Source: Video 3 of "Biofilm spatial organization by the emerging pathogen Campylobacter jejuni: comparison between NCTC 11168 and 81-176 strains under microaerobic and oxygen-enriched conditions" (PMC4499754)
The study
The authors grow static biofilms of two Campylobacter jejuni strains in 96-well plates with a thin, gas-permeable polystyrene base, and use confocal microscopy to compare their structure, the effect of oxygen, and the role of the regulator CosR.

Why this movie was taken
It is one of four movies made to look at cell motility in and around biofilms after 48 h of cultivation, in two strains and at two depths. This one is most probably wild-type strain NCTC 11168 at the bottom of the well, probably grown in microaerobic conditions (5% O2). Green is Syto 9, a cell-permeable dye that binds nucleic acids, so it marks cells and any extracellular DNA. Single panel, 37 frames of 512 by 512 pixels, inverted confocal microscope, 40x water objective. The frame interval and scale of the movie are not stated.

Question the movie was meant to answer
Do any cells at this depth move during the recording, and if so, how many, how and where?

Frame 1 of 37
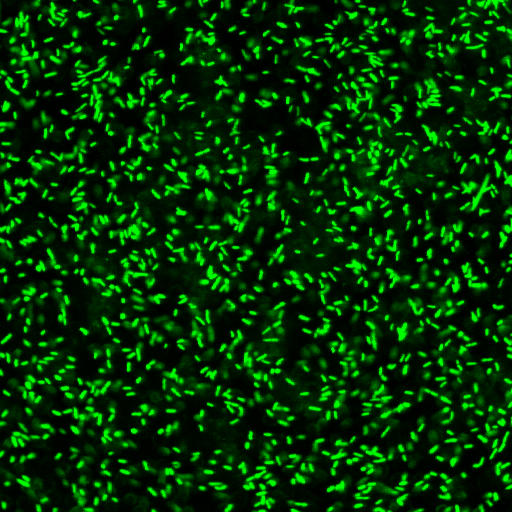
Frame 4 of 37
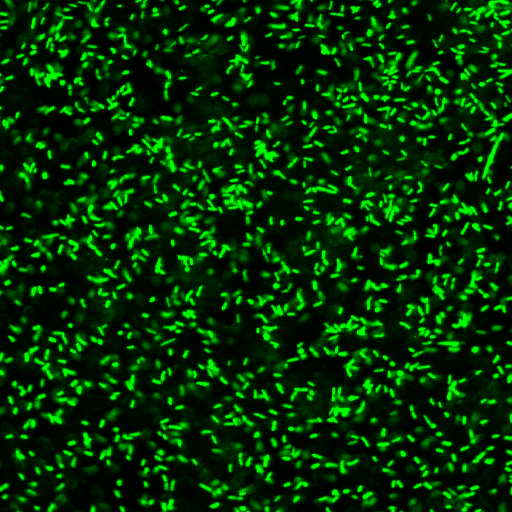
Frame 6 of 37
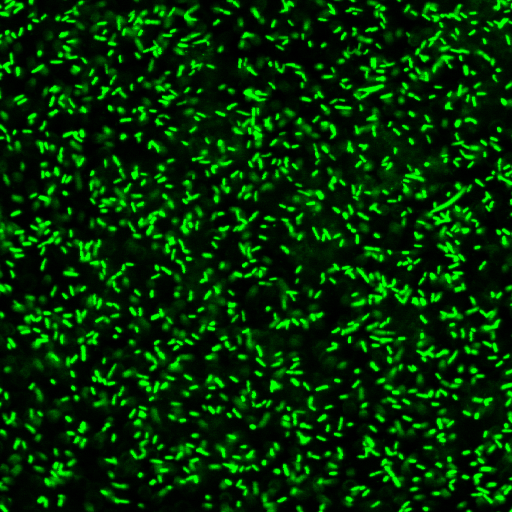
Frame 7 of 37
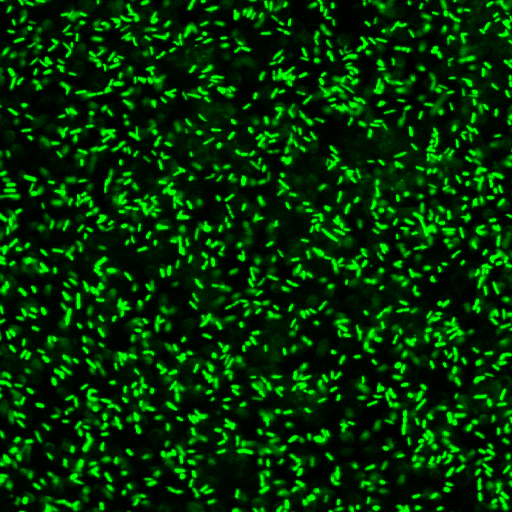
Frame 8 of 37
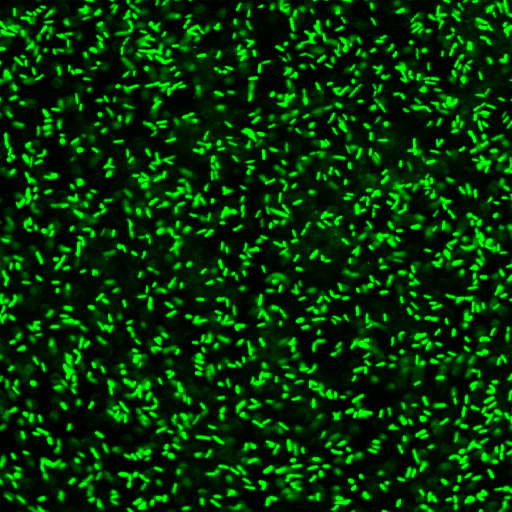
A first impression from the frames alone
The base of the 48-hour culture holds a steady crowd of swimmers, not an attached layer. Seen: about 1,140 cells per frame, with positions and headings replaced between consecutive frames, while density holds and almost none of the cells is found again within a body length. The pooled analysis in the notes gives an excess of same-heading rods 3 to 7 body lengths ahead along their own axis. Known: the base is where biofilm attachment is normally expected. Inference: at this depth, cell number is set by balanced exchange through the focal plane, so an endpoint image would look like a surface layer although almost nothing is attached. The strain and position are themselves inferred.

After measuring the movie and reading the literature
Swimming crowd over faint fixed clouds
At the presumed bottom of a two-day Campylobacter culture only 2 of about 900 visible cells stay in place, fitting the authors' report of swimmers there, but averaging over time also shows faint fixed clouds of stained material.

First, what cannot be tested here: there is no killed or paralysed control, no wash, no frame interval or scale, and no depth stack. Swimming of the short rods is therefore an inference, and what sits on the plastic is unknown.

The observation itself holds. Consecutive frames are almost uncorrelated (0.018, null -0.002), and a rod is re-found within a body length no more often than by chance (11.9% against 11.6%). The count stays at 913 +/- 19. Only 2 of about 900 bright cells are fixed, and the same measurement recovered every permanently fixed cell that was planted. The two mid-depth movies keep more of their pattern (0.37 and 0.79); the other base movie turns over almost as fast.

Swimming is the best reading. One long cell makes mainly axial steps of 35-63 px in 7 of 11 single-frame intervals, pauses, and backs up once (crops). Short rods show a small excess of same-heading partners 45-75 px ahead in the next frame. No common drift or steady flow was found. Against this, the axial excess is weak and fails to repeat in Video 1, and rod lengths along and across the scan give no sign of speed. With the 400 Hz scan in Methods and an assumed rod length, the speed would be ordinary for the species.

The claim that almost nothing is attached must be narrowed to bright, in-focus cells in this plane. The 20th percentile of each pixel over time shows lacy fixed clouds over about a sixth of the field. They reproduce between halves of the movie (0.78), vanish when frames are rolled (-0.004), and contain both fixed cells. They could be matrix, extracellular DNA or an attached layer out of focus; one plane cannot tell.

The main result is not new. The paper reports most motile cells at the bottom of the well and, for this strain, mostly outside the biofilm. Figure 1 shows only scattered clumps for it at 48 h, although the text says most biofilm mass was attached at the bottom. No wash is described after growth, so free swimmers are expected. Swimmers inside another species' biofilm are also known.

What remains is the fixed haze and its relation to swimmers: no depletion over it in this movie, depletion in Video 1. With one field each and inferred strain labels this is only a lead. A timed depth stack with a DNA or matrix stain, before and after washing, would decide it.

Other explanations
BROWNIAN MOTION WITH A LONG FRAME INTERVAL (0.08). For: the interval is not stated and the axial signature of short rods is weak. Against: one long cell keeps its heading over repeated axial steps of up to 63 px (n = 1); mid-depth movies of equal frame number keep more of their pattern, though their interval is also unknown.
BULK FLOW OR STAGE DRIFT (0.03). For: would displace every free cell. Against: no shifted whole-field correlation peak; in 16 local windows peaks were z 3.2-4.2 at scattered shifts, except one of z 6.9 at near-zero shift in the window holding both fixed cells; haze and fixed cells stay. Irregular fast swirling is not excluded and no flow was planted as a control.
FRAMES ARE A DEPTH STACK (0.01). Against: the long cell recurs and travels sideways; haze stays constant.
HAZE IS LONG-LIVED CROWDING OR ANALYSIS ARTEFACT (0.1). For: bright-cell occupancy rises slightly with haze (0.083 to 0.093). Against: vanishes when frames are rolled; lacy structure reproduces between halves; the background rises fourfold (5.4 to 21.5 grey levels, 5th to 95th percentile), much more than the occupancy.
PLANE LIES ABOVE AN ATTACHED LAYER (0.4, compatible with swimming). For: depth comes only from the text, and the haze could be that layer out of focus. Against: only that the text puts the movie at the bottom.

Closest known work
NEAREST: PMC4499754 (source, opened). Same claim, qualitative. Left as new: the turnover measurement with planted-cell sensitivity and the fixed haze in the time-percentile image.
PMC9273218 (opened, passages): bacilli swimming in a Staphylococcus aureus biofilm by confocal time-lapse; same kind of phenomenon, better measured; different species and a host biofilm of another species.
PMC10790790 (opened, passages): C. jejuni 81-176 swimming speeds; no biofilm movie in the passages read.
PMC4148357 (opened, passages): flagella in C. jejuni 81-176 adhesion, then DNA release and maturation; relevant to a DNA-rich haze; no live swimmers at the base in the passages read.
PMC11202532 (opened, passages): NCTC 11168 biofilm in BHI and chicken juice; discards planktonic cells and washes, unlike here.
PMC4485223 (abstract opening only): filaments form on entry to stationary phase, so long cells at 48 h are expected.
PMC4726332 (abstract opening only): E. coli reaching a surface under an oxygen gradient.

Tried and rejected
Automatic ridge detection of long cells returned mostly image borders; the long cell was then seeded by eye, and its identity across the missing frames 21 and 23 is not proven. The raster-length test was uninformative because the mid-depth Video 2 shows a larger difference than the main movie; an earlier use of it as support is withdrawn. Odd/even line shift showed no offset. Blurred-layer planting did not set a detection limit, since the unplanted movie already correlates highly between halves; the rolled null in a check decided it. Sub-Poisson counts (19 against 30) are not used as evidence of exchange because crowding and merging lower variance too. Aerotaxis to the gas-permeable base was considered but has no test here.

